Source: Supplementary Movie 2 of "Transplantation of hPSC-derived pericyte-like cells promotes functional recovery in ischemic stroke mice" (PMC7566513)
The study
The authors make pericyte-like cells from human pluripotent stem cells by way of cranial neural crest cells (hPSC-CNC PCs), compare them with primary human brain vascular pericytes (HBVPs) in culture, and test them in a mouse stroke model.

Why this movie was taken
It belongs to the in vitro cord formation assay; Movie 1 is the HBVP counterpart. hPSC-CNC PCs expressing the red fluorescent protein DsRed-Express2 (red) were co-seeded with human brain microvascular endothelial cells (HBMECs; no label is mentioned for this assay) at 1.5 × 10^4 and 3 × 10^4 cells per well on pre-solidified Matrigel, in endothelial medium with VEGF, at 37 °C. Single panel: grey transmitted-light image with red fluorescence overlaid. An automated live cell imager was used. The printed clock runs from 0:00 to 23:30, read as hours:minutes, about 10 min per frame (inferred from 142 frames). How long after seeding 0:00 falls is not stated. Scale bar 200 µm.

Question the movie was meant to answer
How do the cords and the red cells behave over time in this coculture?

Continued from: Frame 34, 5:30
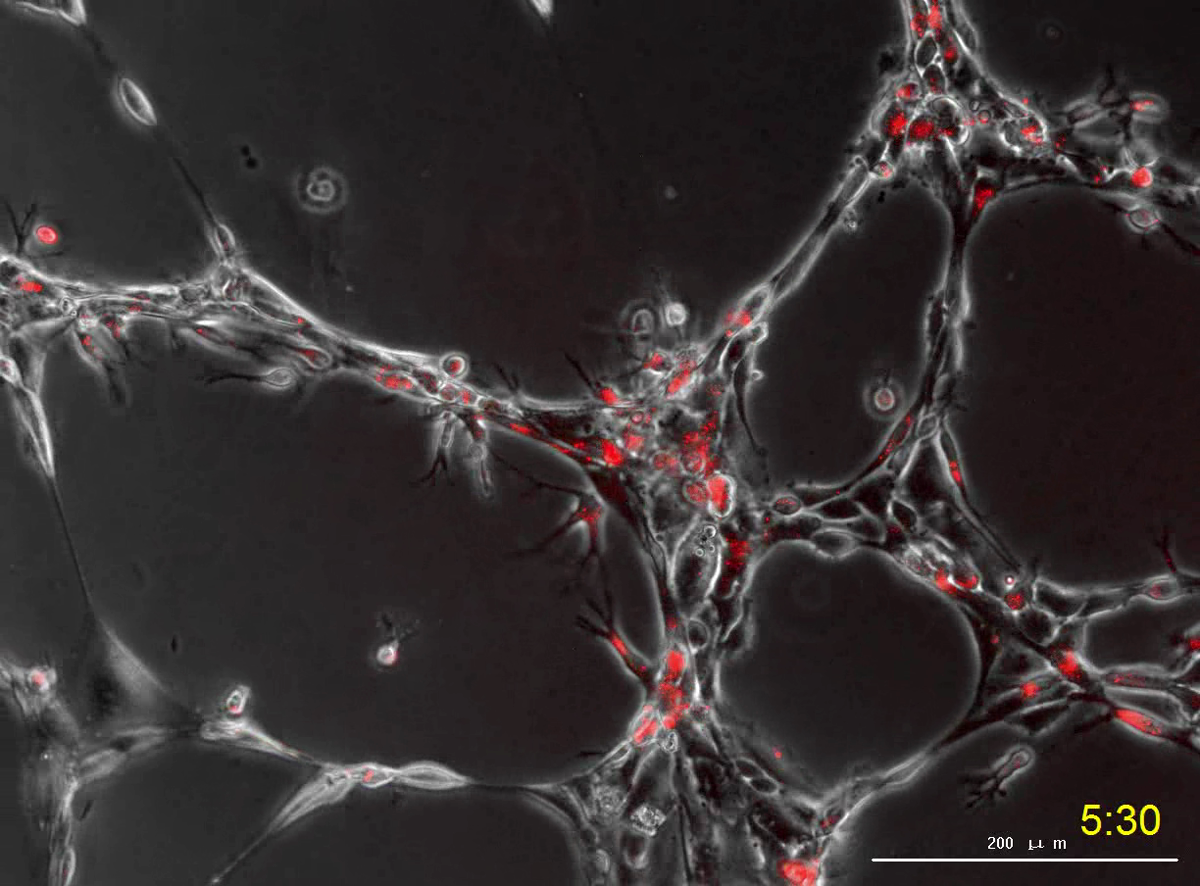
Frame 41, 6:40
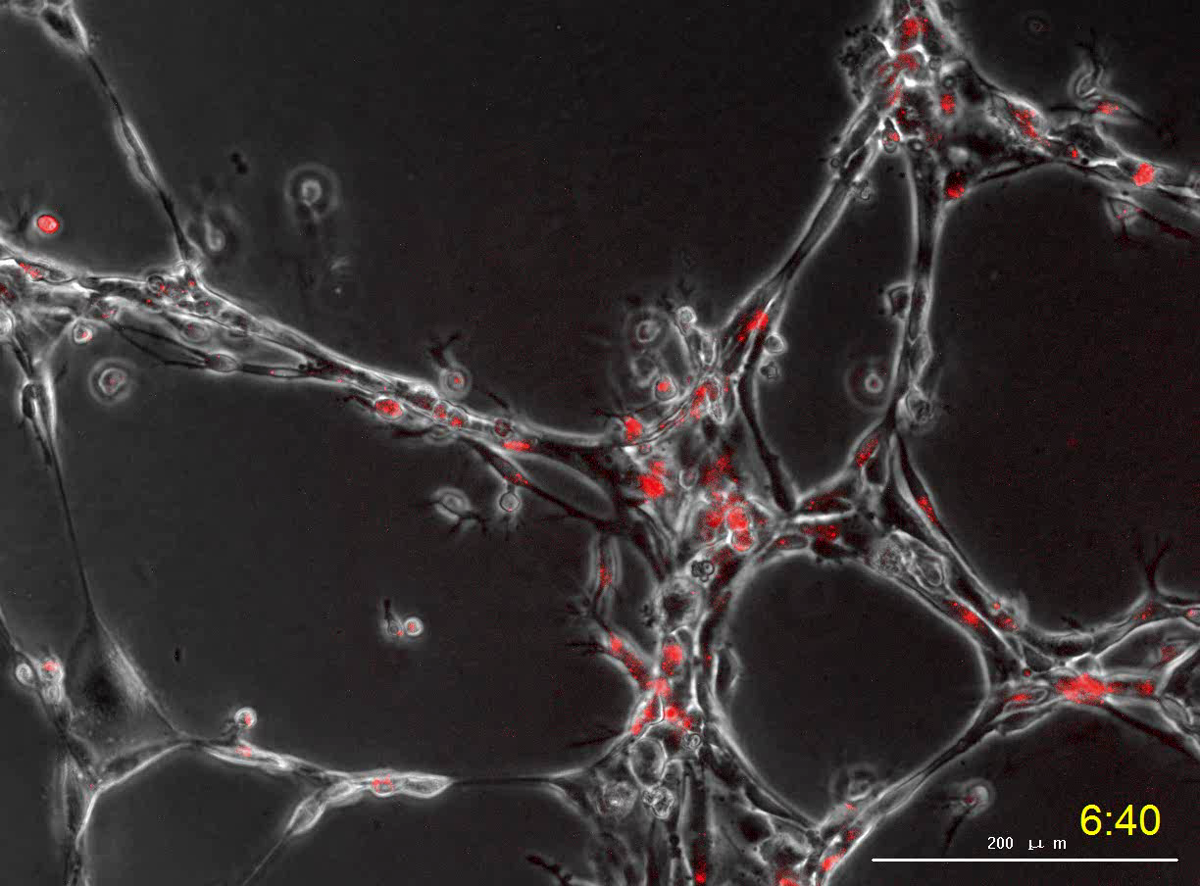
The network is consolidating again, with cell division adding to it and some cells coming loose from its edges. On the upper rim of the large round mesh, an unlabelled, presumably endothelial cell rounds up by 5:40, becomes a doublet by 6:00 and has flattened into the rim by 6:20, a convincing division within a cord. The strands there merge and the mesh rim smooths, as shared tension would predict.

Pericyte-like cells join in. Near the right-hand junction, narrow strands zip together and scattered DsRed cells gather into one cluster, by migration, towing or both. The branched DsRed cell moves roughly 35 µm down beside the central column and elongates toward the DsRed cells below, while a new strand encloses a small mesh above it; whether it built that strand is unclear.

Meanwhile, several unlabelled cells beneath the central cord round up on the open gel, suggesting weakened attachment. Granular, rounded cells within the column by 6:30 could be dividing, stressed or crowded out of the cord.

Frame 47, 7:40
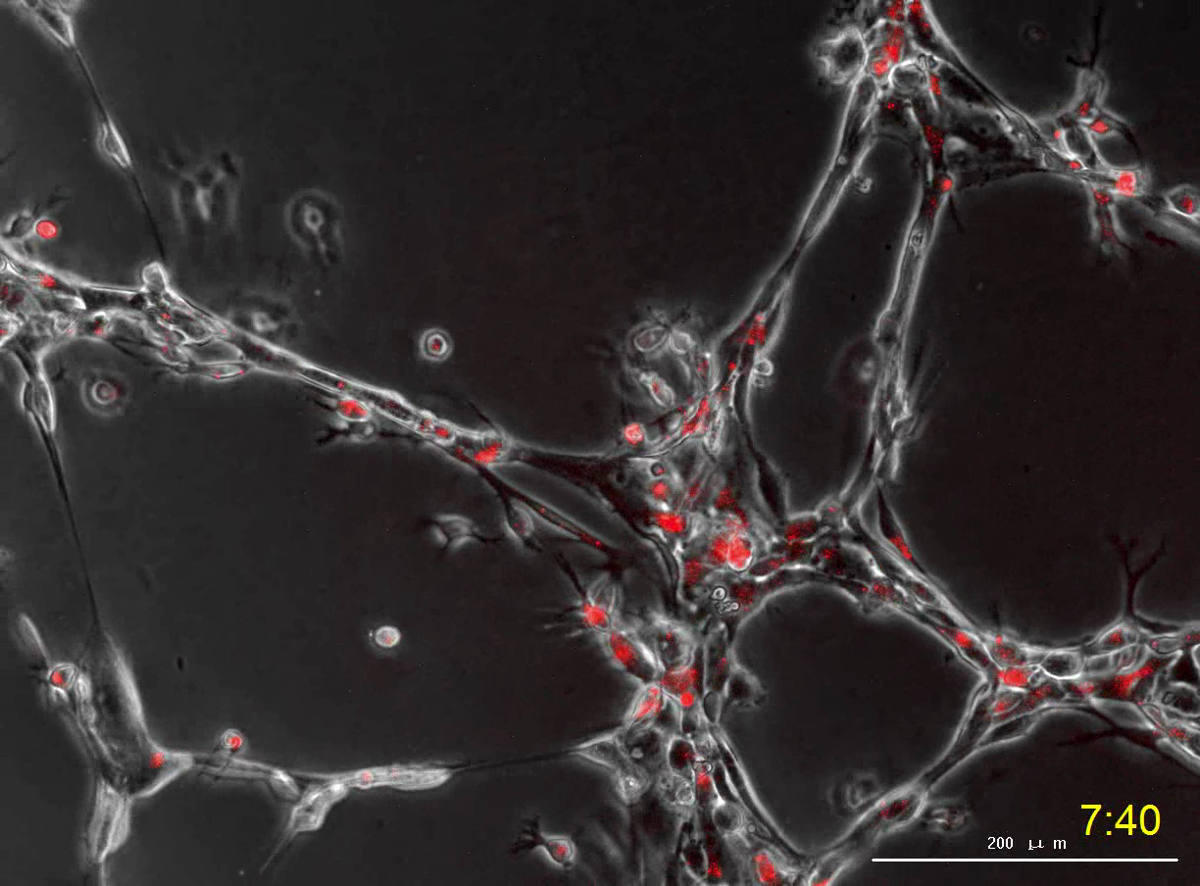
The network is now being pulled along its own cords while cells settle into the mesh rim. Two swollen, unlabelled, presumably endothelial cells in the round mesh's upper rim separate by 7:10, elongate along the strand and are largely flattened by 7:40. They may be respreading daughters, but no division is visible here.

Two DsRed cells on the central cord and the foot of the thread above them shift about 20 µm the same way, away from the central node. This shared movement points to contractile towing of the whole cord. By contrast, on the lower-left strand a DsRed cell steadily travels roughly 60 µm into the junction while a rounded neighbour barely moves, favouring active migration.

Other cells are letting go: one beside the central cord withdraws its processes, rounds up and drifts away. Beneath the central node, a small cluster of refractile beads persists without respreading, probably a dying cell's fragments, though no death marker confirms this.

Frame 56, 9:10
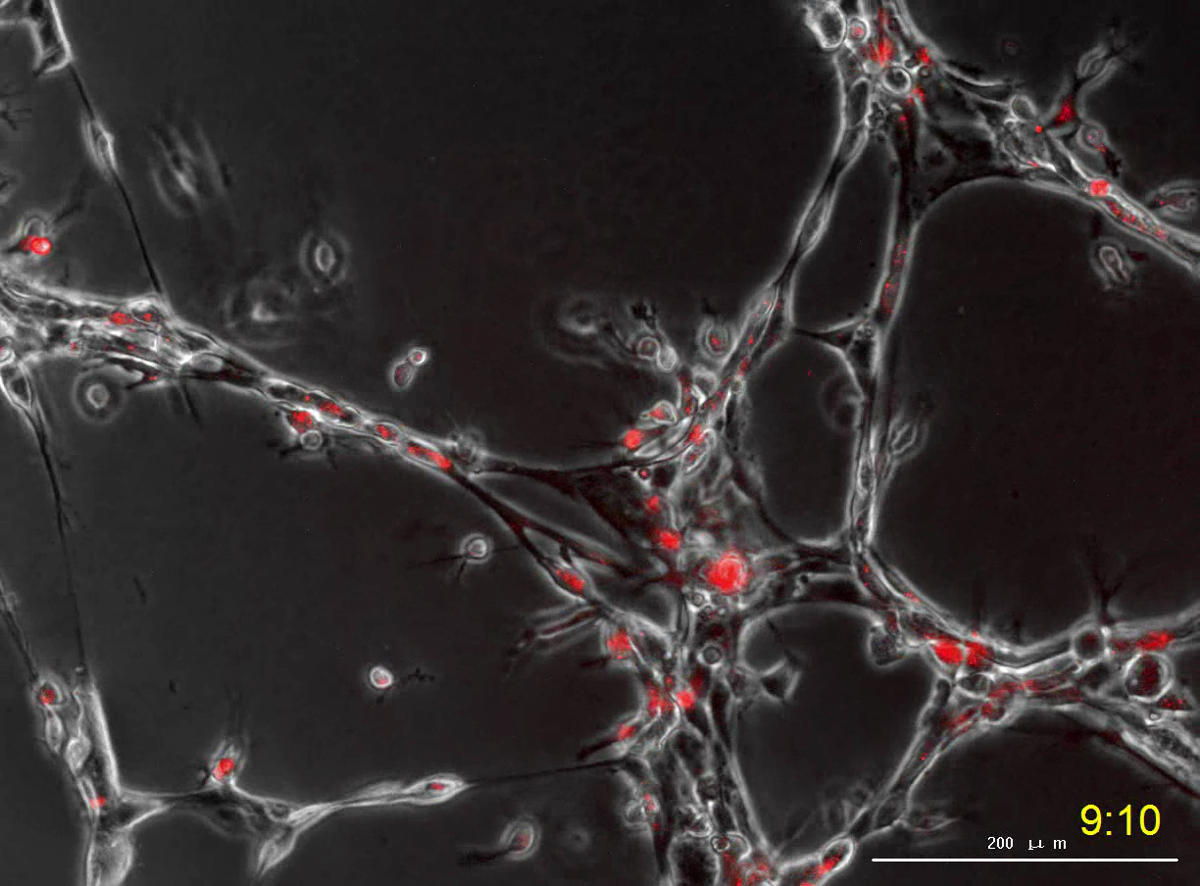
The network is tightening as a whole, yet it still builds a new link. In the tall mesh above the right-hand cord, an unlabelled, presumably endothelial cell on one rim becomes triangular by 8:40, and its process spans about 55 µm to the diagonal cord by 9:00, splitting the mesh. Its pulled-in corners suggest the bridge already bears tension. The round mesh below narrows by roughly 30 µm as its right junction moves inward with the DsRed pair there.

On the central cord, three DsRed cells shift about 35 µm away from the node, keeping their spacing, which again favours towing. By contrast, the DsRed cell beside the column climbs the adjoining strand, mostly before 8:20, and elongates along it, probably migrating. At the node, DsRed cells compact into a rounded mass.

Rounding is not always terminal: an unlabelled cell below the central cord withdraws its branches by 8:00, then regrows processes by 8:40.

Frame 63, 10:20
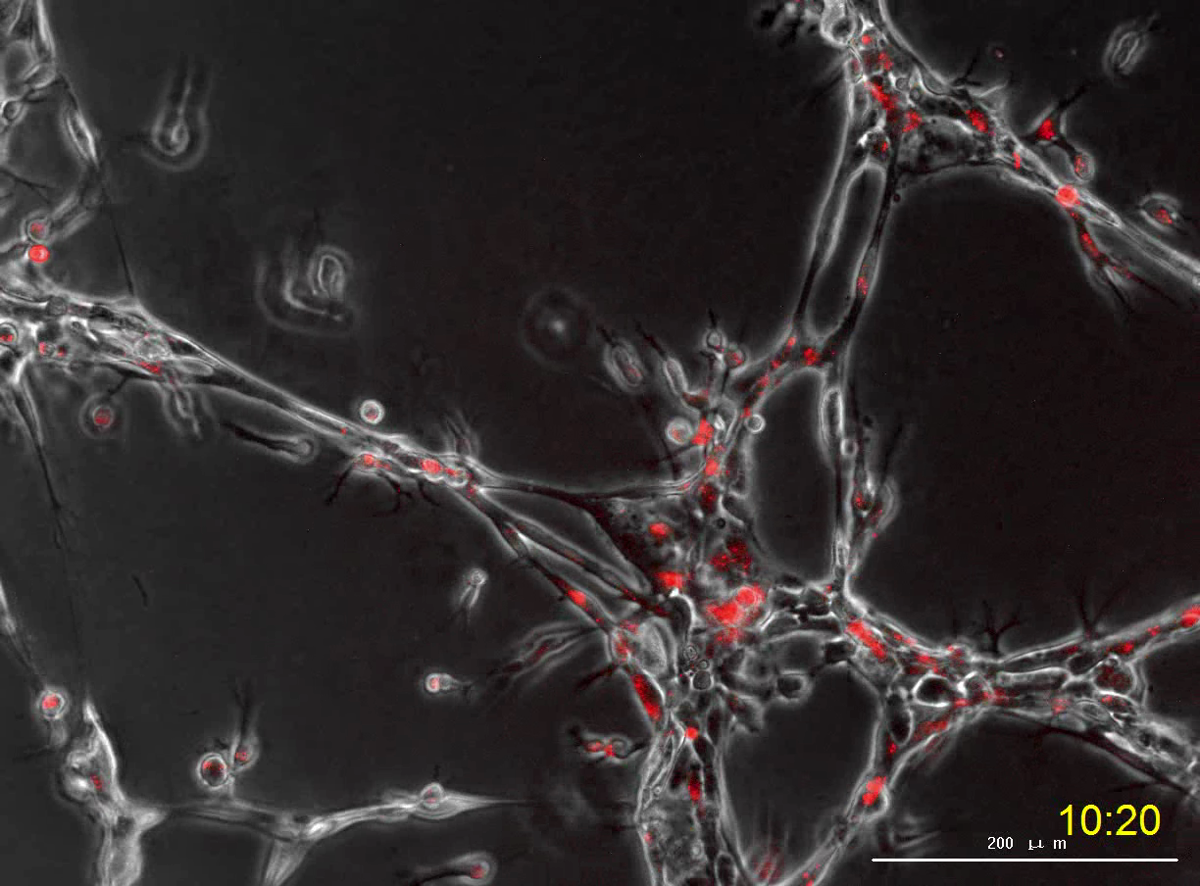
The network is contracting around its nodes, turning recent bridges into junctions. The bridge across the tall mesh shortens until its flanking cords meet at a compact junction, and DsRed cells are inside it by 10:00. The double strand between the central node and right-hand cord closes into one by 10:20, while the round mesh below narrows by another 35 µm or so. Shared actomyosin tension probably drives this, with spreading cells sealing gaps.

Pericyte-like cells also move within the cords. One of the paired DsRed cells beside that mesh leaves its partner and travels about 55 µm toward the node, elongating; migration and towing probably both contribute. On the central cord, a DsRed cell now heads about 50 µm nodeward while the thread's foot shifts the opposite way, so simple towing no longer explains its movement. The node's rounded DsRed mass loosens, so that compaction was temporary.

The lower-left strand's thread to the column fades, a probable rupture, while a free rounded cell reaches the central cord.

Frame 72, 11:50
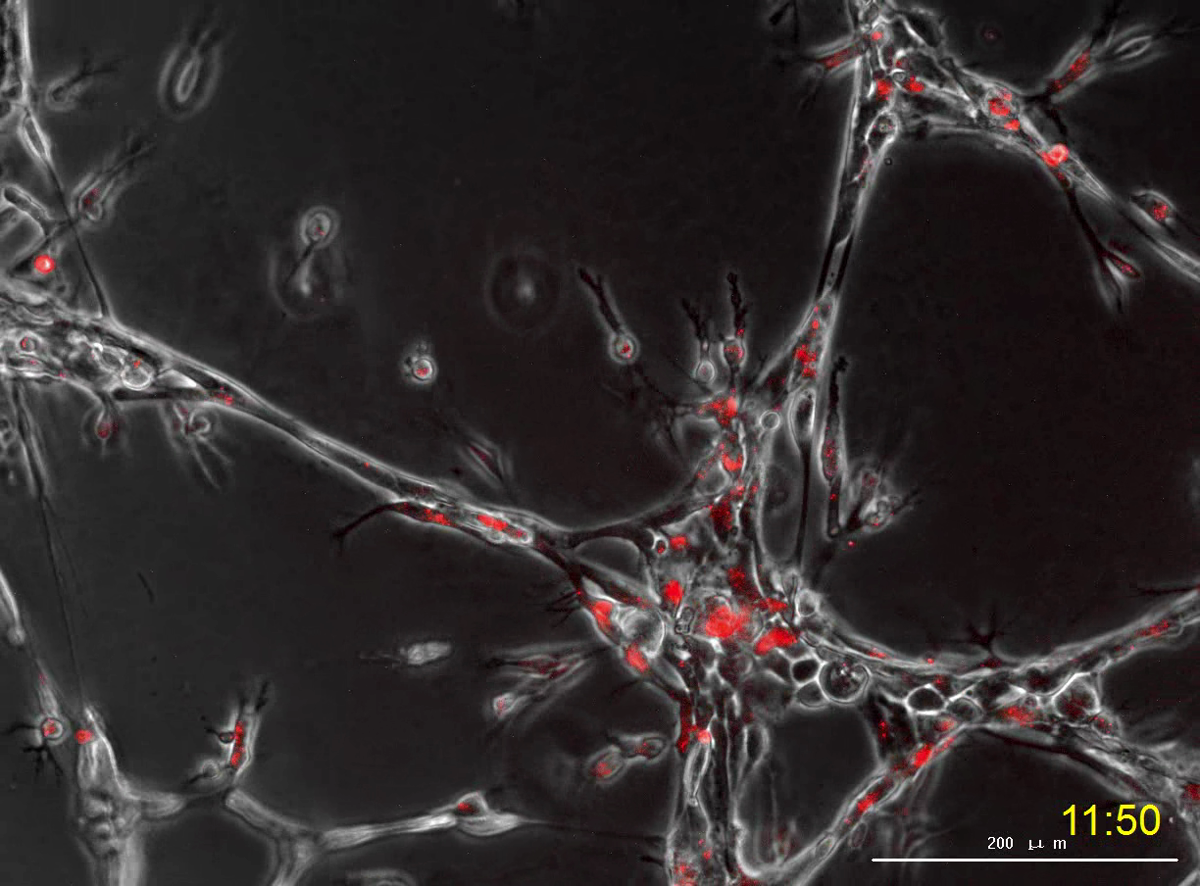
The network is now being drawn into its central node. The central cord's fork and its DsRed pair advance together about 55 µm nodeward, while a DsRed cell on the right-hand cord moves a similar distance toward the node from the opposite side. Convergence of cells and junction points to contractile shortening, although migration may add to it. The oval mesh beside the node collapses from roughly 50 to 20 µm wide, and the double strand above it zips into one. Small bright-rimmed compartments develop along the right-hand cord, probably gaps trapped between crowded cells; these don't demonstrate lumens.

Compaction leaves some cells behind. As the oval's wall shifts, a DsRed spindle cell remains outside it, and the rounded cell that reached the central cord leaves after 11:00, so that recruitment was temporary. A DsRed-bearing process from the column reaches a nearby free DsRed cell by about 11:30, but by 11:50 the link has parted at the column, leaving a faintly DsRed body beside the free cell, so this contact breaks at its cord end. Above the node, rounded cells, some DsRed-bearing, extend long branched processes outward, still exploring the gel.

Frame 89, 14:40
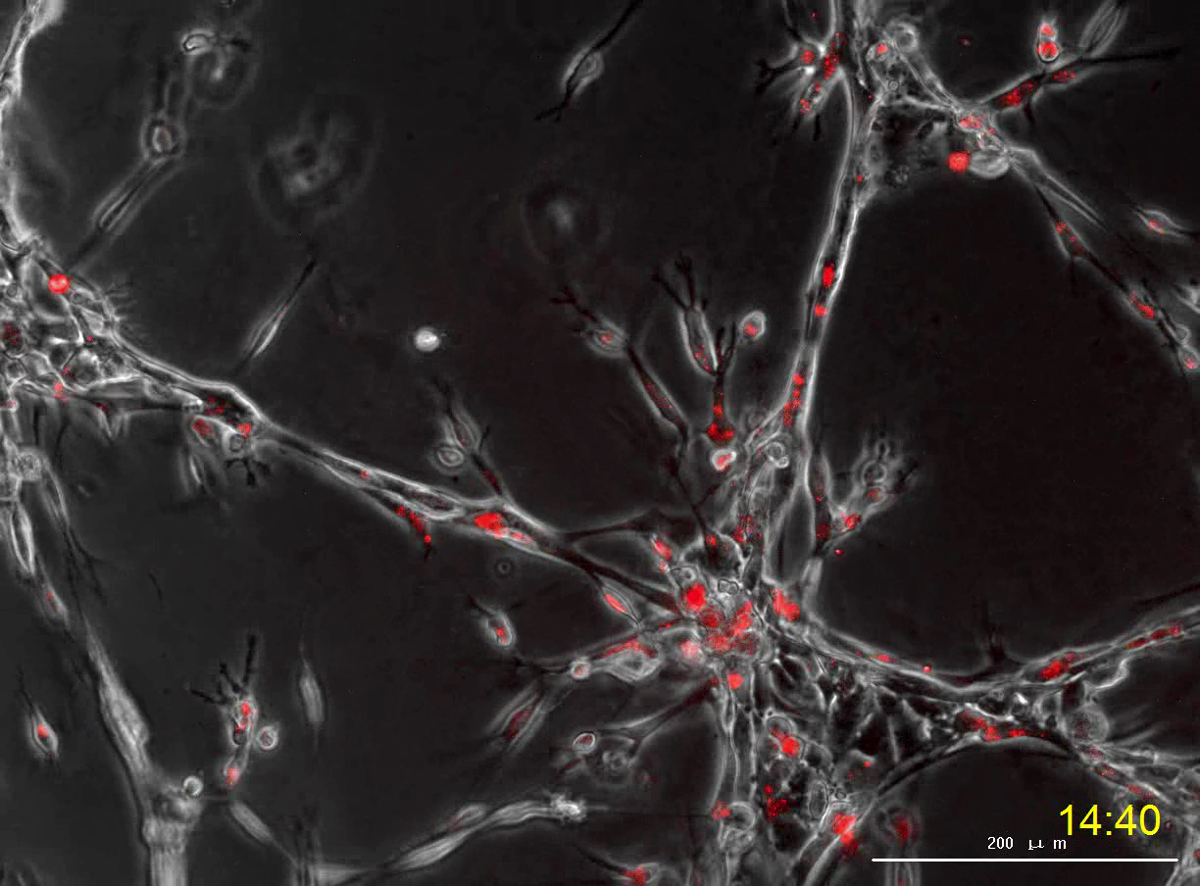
The network is now widening around its central node: cells fill a mesh as a sheet while others sprout outward. Between the column and the right-hand cord, the open mesh fills with thin-walled, spread cells, mostly by 13:20, and DsRed cells lie within it afterwards. The round compartments along that cord become irregular as the sheet extends, which favours transient gaps between cells over stable lumens. Inflow from both cords and cell spreading probably drive this, perhaps as tension slackens there.

Above the node, single exploring cells line up into longer radial chains with branched tips, several containing DsRed. At the node's left edge, the swollen unlabelled cell moves out and flattens, and by 14:10 a spoke links formerly stranded cells to the node, so that exclusion was temporary.

DsRed cells still travel: one climbs the column about 40 µm toward the node, and a rounded one moves roughly 60 µm along the upper-right cord to its junction, mostly after 12:50. Migration or towing could explain either. The node's DsRed mass loosens again after 13:40.

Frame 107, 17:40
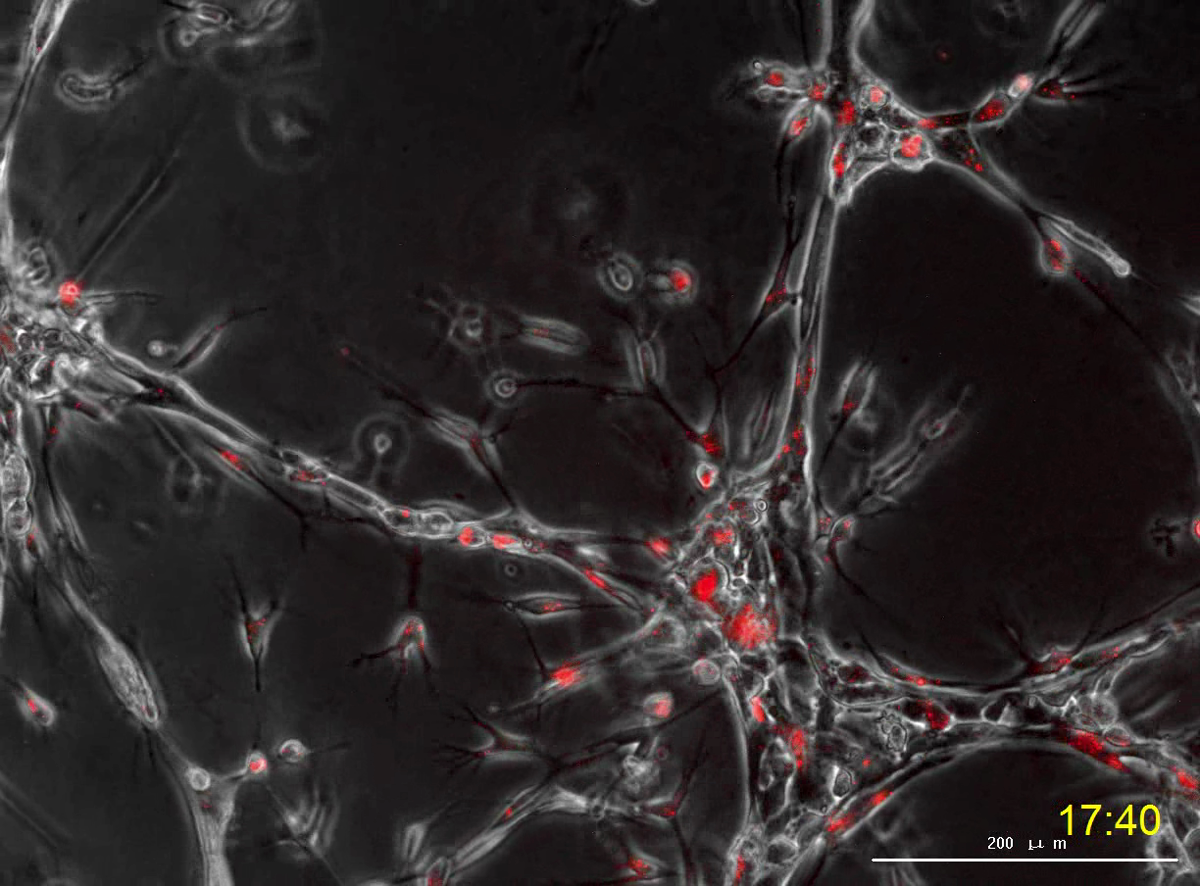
The network is condensing again at its nodes while its margins loosen. Several DsRed cells in the central node, separate at 16:10, gather into one rounded mass by 17:10, though a bright DsRed cell beside it stays distinct. The upper-right junction also compacts, drawing its outer DsRed cell about 30 µm inward. Along the large mesh beyond, the cord thins to a thread by 17:40 as unlabelled and DsRed cells shorten toward the junction, probably under tension. The sheet's thin-walled compartments become denser after 16:40, so the earlier widening partly reverses.

Pericyte-like cells move both ways. One leaves the underside of the central cord around 15:40–16:10 and travels roughly 75 µm into open gel, branching ahead while trailing a thread. That favours active sprouting over towing. Another, rounded above the node, sprouts branches by 16:10 and settles against the right upper cord. A stranded one elongates and shifts about 30 µm nodeward.

The exploring radial chain reaches a rounded cell by 16:10, and its outer cell separates by 17:40, but by then its inner part has sent a process to a second rounded cell; individual links are temporary while exploration continues.

